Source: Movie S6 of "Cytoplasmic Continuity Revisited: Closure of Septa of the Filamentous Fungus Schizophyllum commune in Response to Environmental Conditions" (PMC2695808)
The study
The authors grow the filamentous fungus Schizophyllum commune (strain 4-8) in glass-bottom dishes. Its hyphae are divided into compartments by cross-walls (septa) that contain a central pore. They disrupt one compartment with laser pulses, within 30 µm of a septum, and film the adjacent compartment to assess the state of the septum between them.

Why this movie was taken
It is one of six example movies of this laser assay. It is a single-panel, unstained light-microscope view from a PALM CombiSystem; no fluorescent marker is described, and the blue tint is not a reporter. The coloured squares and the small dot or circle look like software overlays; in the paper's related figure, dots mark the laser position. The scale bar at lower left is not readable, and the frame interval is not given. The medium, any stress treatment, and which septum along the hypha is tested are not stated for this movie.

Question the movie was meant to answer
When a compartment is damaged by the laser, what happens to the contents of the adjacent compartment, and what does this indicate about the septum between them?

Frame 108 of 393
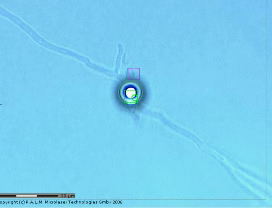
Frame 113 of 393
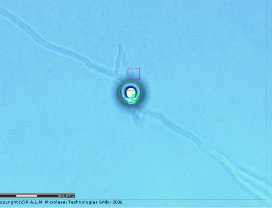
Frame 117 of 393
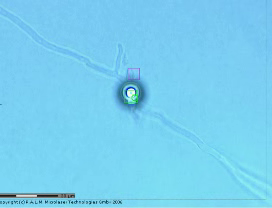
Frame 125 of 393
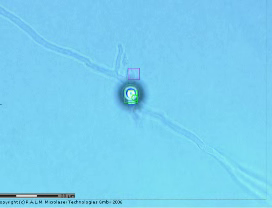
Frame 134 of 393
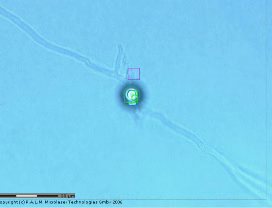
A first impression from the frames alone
A refractile body appears to pass the presumed septum without clear delay and moves faster near the wound. Seen, per the notes: a refractile body beyond the cross-line moves one way toward the wound while the walls stay put. It reaches the line by about frame 134, and a dark/bright edge continues the same track on the wound side, covering about 12 µm in frames 173-196. Established: septal pores in these fungi are submicrometre and flanked by perforated caps, so a visible organelle should be delayed or squeezed. Inference: either the pore and cap pass or deform large organelles under bulk flow, or the body stopped and a different object continued, or the cross-line is not a complete septum. The speed-up is also odd if driving pressure only decays; it could reflect a falling load of viscous cytoplasm ahead of the body as the tube empties.

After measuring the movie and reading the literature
Vacuole seems to slip through a cross-wall
In one of six movies, a body the authors call a vacuole is carried to a fungal cross-wall after a laser cut, appears on the other side, lingers there, then speeds toward the cut; the passage itself is already shown in the authors' Figure 2.

Bursting one compartment of a Schizophyllum commune hypha lets its neighbour push cytoplasm through an open septal pore. Does a visible organelle ride that flow through the septum without delay, then accelerate? The evidence is one body in one hypha, one of six movies.

The key limit comes first. A test for a single unbroken track across the line gave no support: the score for this movie was 2.85, but 2.98 with time reversed, and a closed-septum movie scored higher. The test cannot tell open from closed, so continuity is not measured in this file. The file also holds only about 92 distinct images.

What is seen is motion on each side. A dark edge approaches from 10 um beyond the line at about 0.83 px per frame, and a spot is past the line by frame 133. A bright body then moves one way toward the wound, with a path score of 3.17 against a shuffle maximum of 2.34 and 1.53 reversed. Its speed is 0.32, then 0.80, then 1.27 px per frame, with non-overlapping intervals; slow-then-fast held in all eight analysis choices. The walls stay put.

So the first reader was partly right. The front shows no measured delay at the line. The bulk, drawn out along the tube, does linger, but 4-9 um past the line. A dark residual at the line lasts through frame 160 and is gone at 164, just as the body pulls away. That fits a neck held in the pore, a stopped second object, or a video-compression ghost; the cause is untested. The later speed-up is real, but release from the pore and a lighter viscous load cannot be separated. The bubble shrinks smoothly.

Continuity rests mainly on the source paper. Figure 2E-H looks like this same hypha, rotated, with arrows on a vacuole before, at and beyond the starred septum, and its legend says the vacuole moves through it. Figure 1 is only a schematic. The event is therefore already published.

None of the other five movies resolves a crossing. In S5 a large clear body stops about 3 um short of the septum. In S1-S4 none crosses by eye.

The paper quotes pores up to 500 nm and does not discuss how a vacuole several um long gets through. The nearest other paper I opened records vacuole translocation after cutting, without following one through a pore in the passages read. Only the slow-then-fast profile is extra. Fast imaging with vacuole, wall and pore-cap labels would settle identity and squeezing.

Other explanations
1. The first body stops at the line and another continues (about 20%). For: the dark residual at s 84-87 in frames 124-160, the failed crossing test, polarity change. Against: the residual vanishes by 164 with nothing left behind, timing matches emergence, and Fig. 2F-H.
2. Incomplete or unusually wide septum (about 10%, compatible with the main reading). For: no wall stain. Against: a sharp line spans the tube before the shot and the authors star it.
3. Slow phase from local shape, bend or focus, or wound-side back-pressure, rather than the pore. Not excluded: the slow zone is past the line.
4. Speed-up from a lighter viscous load rather than release. Not separable. The bubble shrinks smoothly, 772 to 430 px in frames 113-199. A second far-side body at about 0.44 px/frame (frames 195-245), slower than the first body's 1.27 at that time, does not match equal flow in an equal tube, but its track jumps between objects.
5. Codec or focus artefact: under 5% for the wound-side motion. Possible for the residual at the line (skipped blocks), not tested.

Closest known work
PMC2695808 (source, opened): same event, apparently same hypha; the passage is published, the kinetics are not.
PMC7138781 (opened at passages): nearest other paper opened; S. commune laser dissection, leakage used to call septa open, vacuole translocation after cutting recorded, vacuoles suggested to block openings; no single vacuole followed through a pore in the passages read.
PMC2694278, PMC5745230, PMC5656841: search entries only, not opened; ascomycete flow and Woronin-body plugging.
The 2010 septal pore cap paper was seen only as a reference.
Left as new: only the slow-then-fast profile of one body.

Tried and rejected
Crossing test on all six movies: not diagnostic (S6 2.85 vs reversed 2.98; S3 4.45 vs 4.58; S4 4.53 vs 4.56; false positives in S1 4.17 vs 3.70 and S2 4.36 vs 4.19; S5 4.49 vs 4.45). Lumen width from wall minima: inconsistent. Bubble step as trigger: none. Flux balance with the second body: track jumps from s 134 to 119. My earlier statements that nothing stays at the line and that the body is slowest at the septum itself were wrong and are corrected. Searches found no closer case. Not possible here: wall, vacuole or cap labels, and true time.

